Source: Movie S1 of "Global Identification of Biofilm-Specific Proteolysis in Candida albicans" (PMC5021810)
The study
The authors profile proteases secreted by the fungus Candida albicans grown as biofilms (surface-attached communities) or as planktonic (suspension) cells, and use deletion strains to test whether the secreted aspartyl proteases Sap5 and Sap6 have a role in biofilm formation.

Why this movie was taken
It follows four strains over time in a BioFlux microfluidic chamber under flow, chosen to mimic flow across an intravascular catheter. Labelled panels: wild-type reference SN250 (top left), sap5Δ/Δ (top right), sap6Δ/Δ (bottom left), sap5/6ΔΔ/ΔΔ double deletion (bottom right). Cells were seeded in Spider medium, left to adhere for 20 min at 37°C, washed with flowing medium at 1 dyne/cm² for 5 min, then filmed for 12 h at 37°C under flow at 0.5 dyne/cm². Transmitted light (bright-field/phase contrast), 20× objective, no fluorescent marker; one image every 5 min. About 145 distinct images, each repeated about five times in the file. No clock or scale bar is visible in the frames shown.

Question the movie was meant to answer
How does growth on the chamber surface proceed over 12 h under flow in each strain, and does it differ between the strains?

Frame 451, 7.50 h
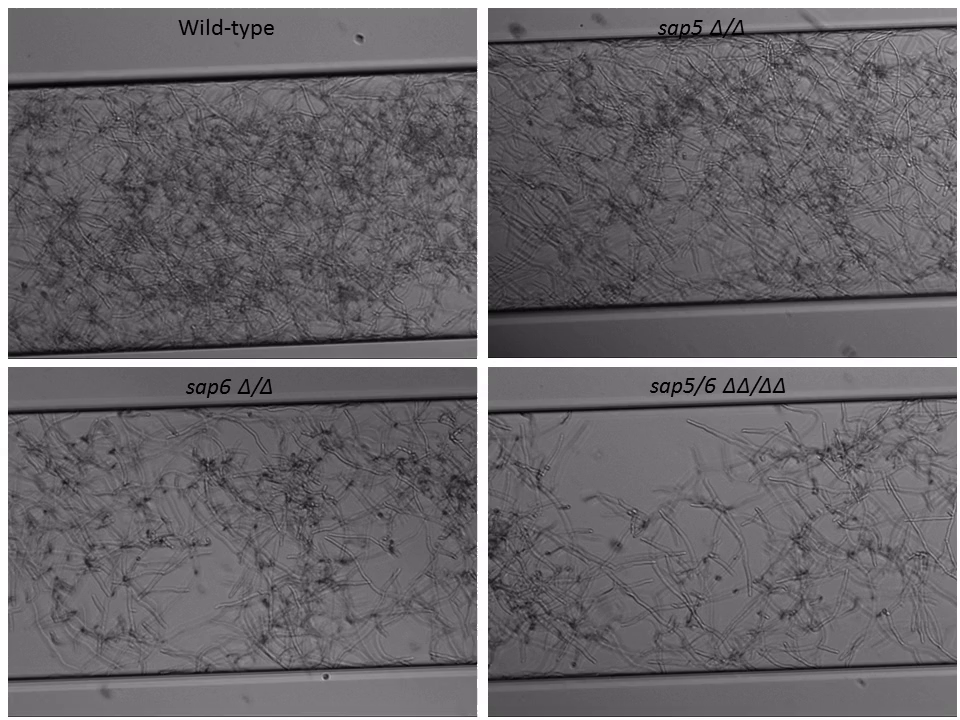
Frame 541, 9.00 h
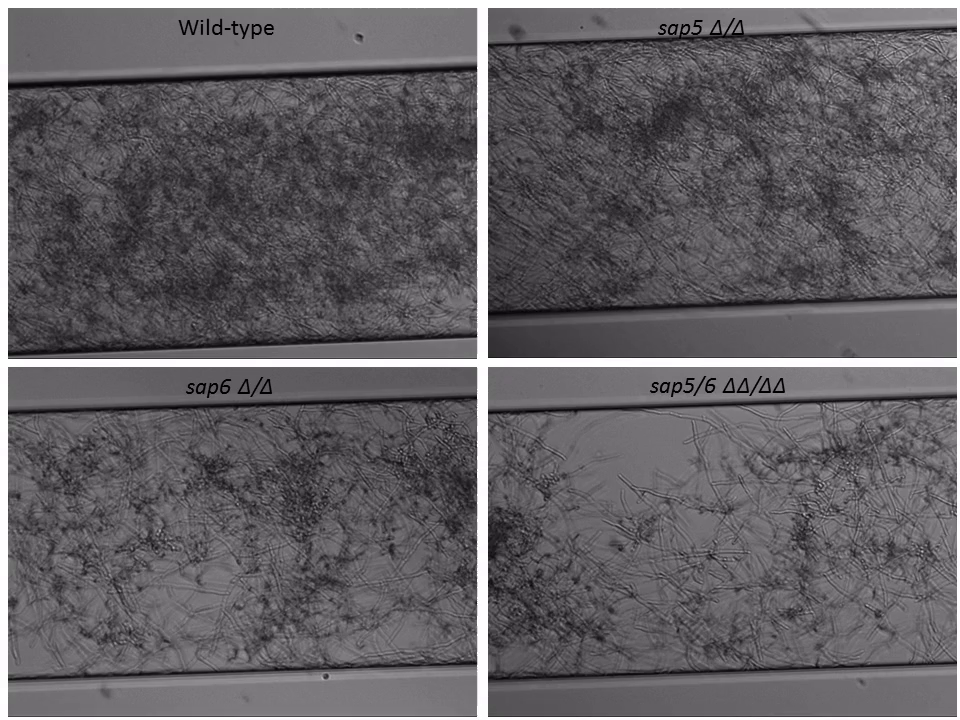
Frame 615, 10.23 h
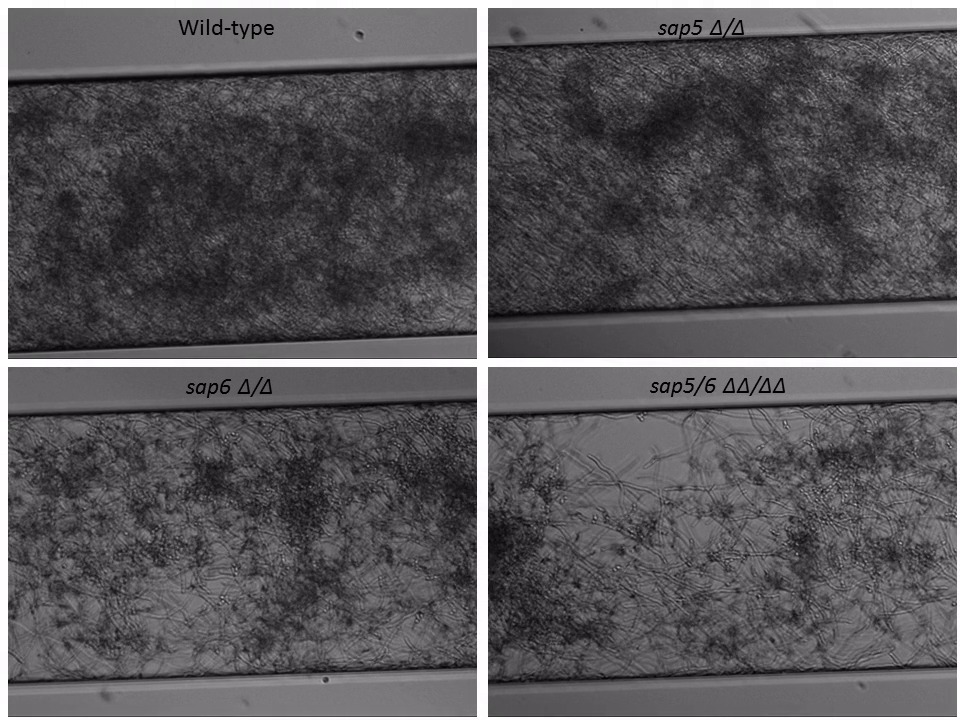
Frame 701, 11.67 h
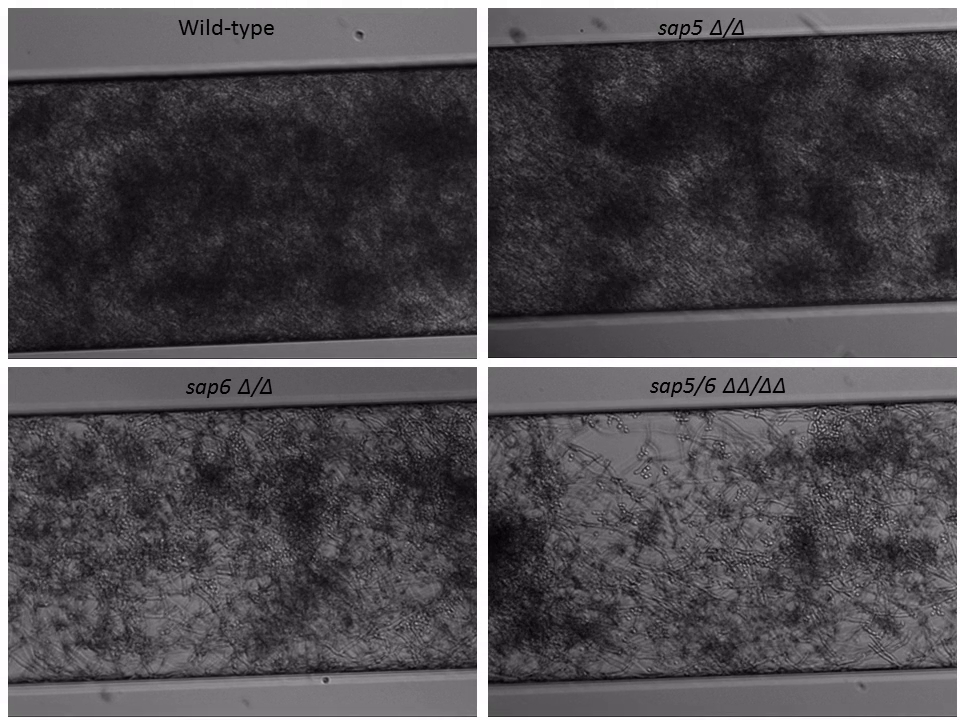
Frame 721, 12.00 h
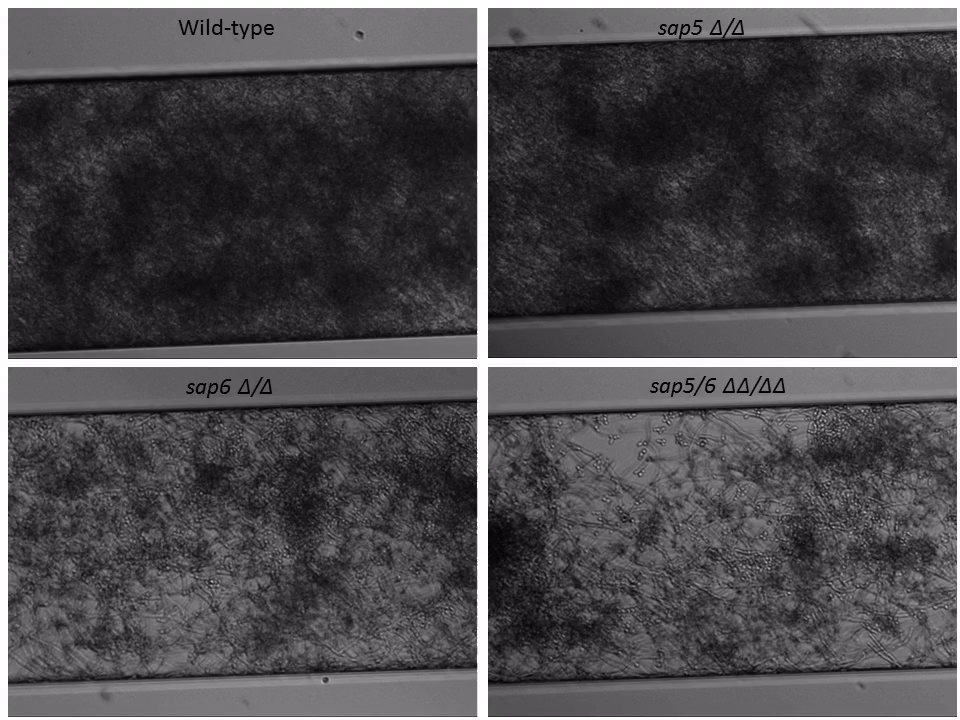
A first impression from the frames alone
Loose yeast pairs and small groups travel across bare floor and collect there before the network reaches them. The notes, made from closer frames, record a small group of round cells appearing on empty floor at about 9.6 h, sliding about ten cell diameters and lodging. From about 10.4 h pairs and groups creep out from the denser end, one pair at roughly 17 cell diameters per hour without touching a filament. This is far slower than free cells in flow should move, so the cells are probably rolling or repeatedly sticking. It is a second colonisation route besides hyphal extension, and it is visible only because this strain left bare floor. The cells' origin (this biofilm or elsewhere in the channel) is unknown.

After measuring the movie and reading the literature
Loose yeast clumps creep slowly across bare floor
Late in the film, small clumps of round yeast cells drift across the last empty patch of one channel at about twenty to thirty-five cell widths per hour, far slower than the set flow should carry a free cell, and some gather there before filaments cover it.

What cannot be tested comes first: with one image every five minutes, no beads and no record of actual flow, this movie cannot tell rolling from stick-slip or from drift in a weak current.

The movement itself is real. In the sap5/6 double mutant a patch by the upper wall holds no detected free round cells at sampled times from about 2 to 9.5 h. At 9.58 h a small group appears by the wall. Five minutes later a matching group lies 47 pixels (about eleven cell diameters) to the right, then stops; from 10 h it creeps left while gaining cells. From 10.33 h a pair leaves the dense right side and crosses the open floor for over an hour at about 23 cell diameters per hour, with no step below 4 pixels. Over seven tracked units, not all independent because two pairs merge, 33 of 33 steps go left. Nearby filaments and wall dust hardly move. Positions were read by eye, since automated trackers missed these cells.

The cells are almost certainly yeast shed by biofilm and moved passively. Why they are slow is open. At nominal shear a free cell at the wall should go about 2000 times faster (estimate). Holding by the surface would do this. But later checks favour a shared slow current, or a clear creeping layer. Four groups of two to five cells outran the first pair by nearly the same ratio, 1.5-1.6, whatever their size, and once position is allowed for no individual difference is established. Two of two groups near the patch paused and then began moving left together at about 10 h. In the separate sap6 channel one group leans right and later left, but not cleanly, and the network shows no turn. Flow direction stayed unknown.

The claim that this is visible only in the double mutant is wrong: sap6 has such groups too. A protease role has no support, with one field per strain and two dense panels unscorable. Cells gathering on bare floor is seen; their founding new growth there is untested, so 'second colonisation route' goes too far.

The paper's relevant passages and Fig 6 report adhesion counts and biofilm area, not this. The ingredients are known: the nearest paper, PMC5715965, describes rolling before attachment, buds shed from hyphae and colonies seeded by detached cells; PMC6707306 and PMC2847914 agree on shedding. What remains is a slow directed creep late in growth, in one field, quite possibly weak flow. I score it as a new case of a known kind.

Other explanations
1. Weakened, stalled or reversing current (clogging, pressure change): see above, about 50%. Further test: sap6 groups. Group Q goes 4 right, 3 still, 1 left up to f599, then 3 right, 2 still, 7 left; group R goes left at f599-f609 then stops. This leans towards a shared turn but is not clean, and network motion shows no turn in any panel.
2. Adhesion-limited rolling or stick-slip: about 35%. For: W pauses, P is slow. Against: no size effect beyond position, W and P pause together.
3. Cells carried by moving filaments or unseen matrix: about 10%. A moves about 8 px per step while adjacent filaments hardly move; a creeping clear gel is not excluded and would also give position-locked speeds.
4. Tips or buds of out-of-focus filaments: under 2%. No stalk; A crosses about 106 px.
5. Inert debris: under 2%. Cell-sized doublets and branched clusters that gain cells.
6. Stage drift or repeated frames: under 1%. Wall dust is nearly fixed in x. The last two distinct images are almost identical here, so no motion is read from that step.
7. Effect of deleting SAP5/6: no support. 1 field per strain; 2 panels scorable, and round-cell groups appear in both.

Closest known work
Nearest: PMC5715965 (opened). C. albicans in a flow cell at 0.8 dyn/cm2: cells often roll before attaching, yeast buds detach from hyphae at 37 °C, new colonies form from cells detached upstream, 'continuous detachment and seeding'. Same: shedding, rolling, reseeding. Differs: rolling is described in the attachment phase with added cells; images every 15 min in the growth phase; no hour-long slow creep or speed in the passages read.
PMC6707306 (opened): model of rolling, attachment, then commitment or dispersal; dispersed cells mainly lateral buds. At 23 °C.
PMC2847914 (opened): dispersion is continuous, greatest at 5-12 h, mostly yeast; counts effluent.
PMC6106089 (abstract only): dispersed cells are yeast from top hyphal layers.
PMC8352988 (abstract only): modelled biofilm migration in shear.
Left as new: only the slow, directed creep late in growth, in one field.

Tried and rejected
Threshold tracking and patch-matching links: both missed visible pair A, unusable. Flow direction from network motion: slight rightward drift at 3-6 h in all four panels, stage drift not excluded, no clear mean drift later except a tiny leftward value in sap6; early germ tubes mixed. Larger groups move faster: my earlier reading, withdrawn, since D and E are pairs and outran A by the same ratio as B and C. Distinct speeds as proof against a shared current: withdrawn for the same reason. A search for more early movers in three other regions gave no further clean tracks; sap6 right side too dark.

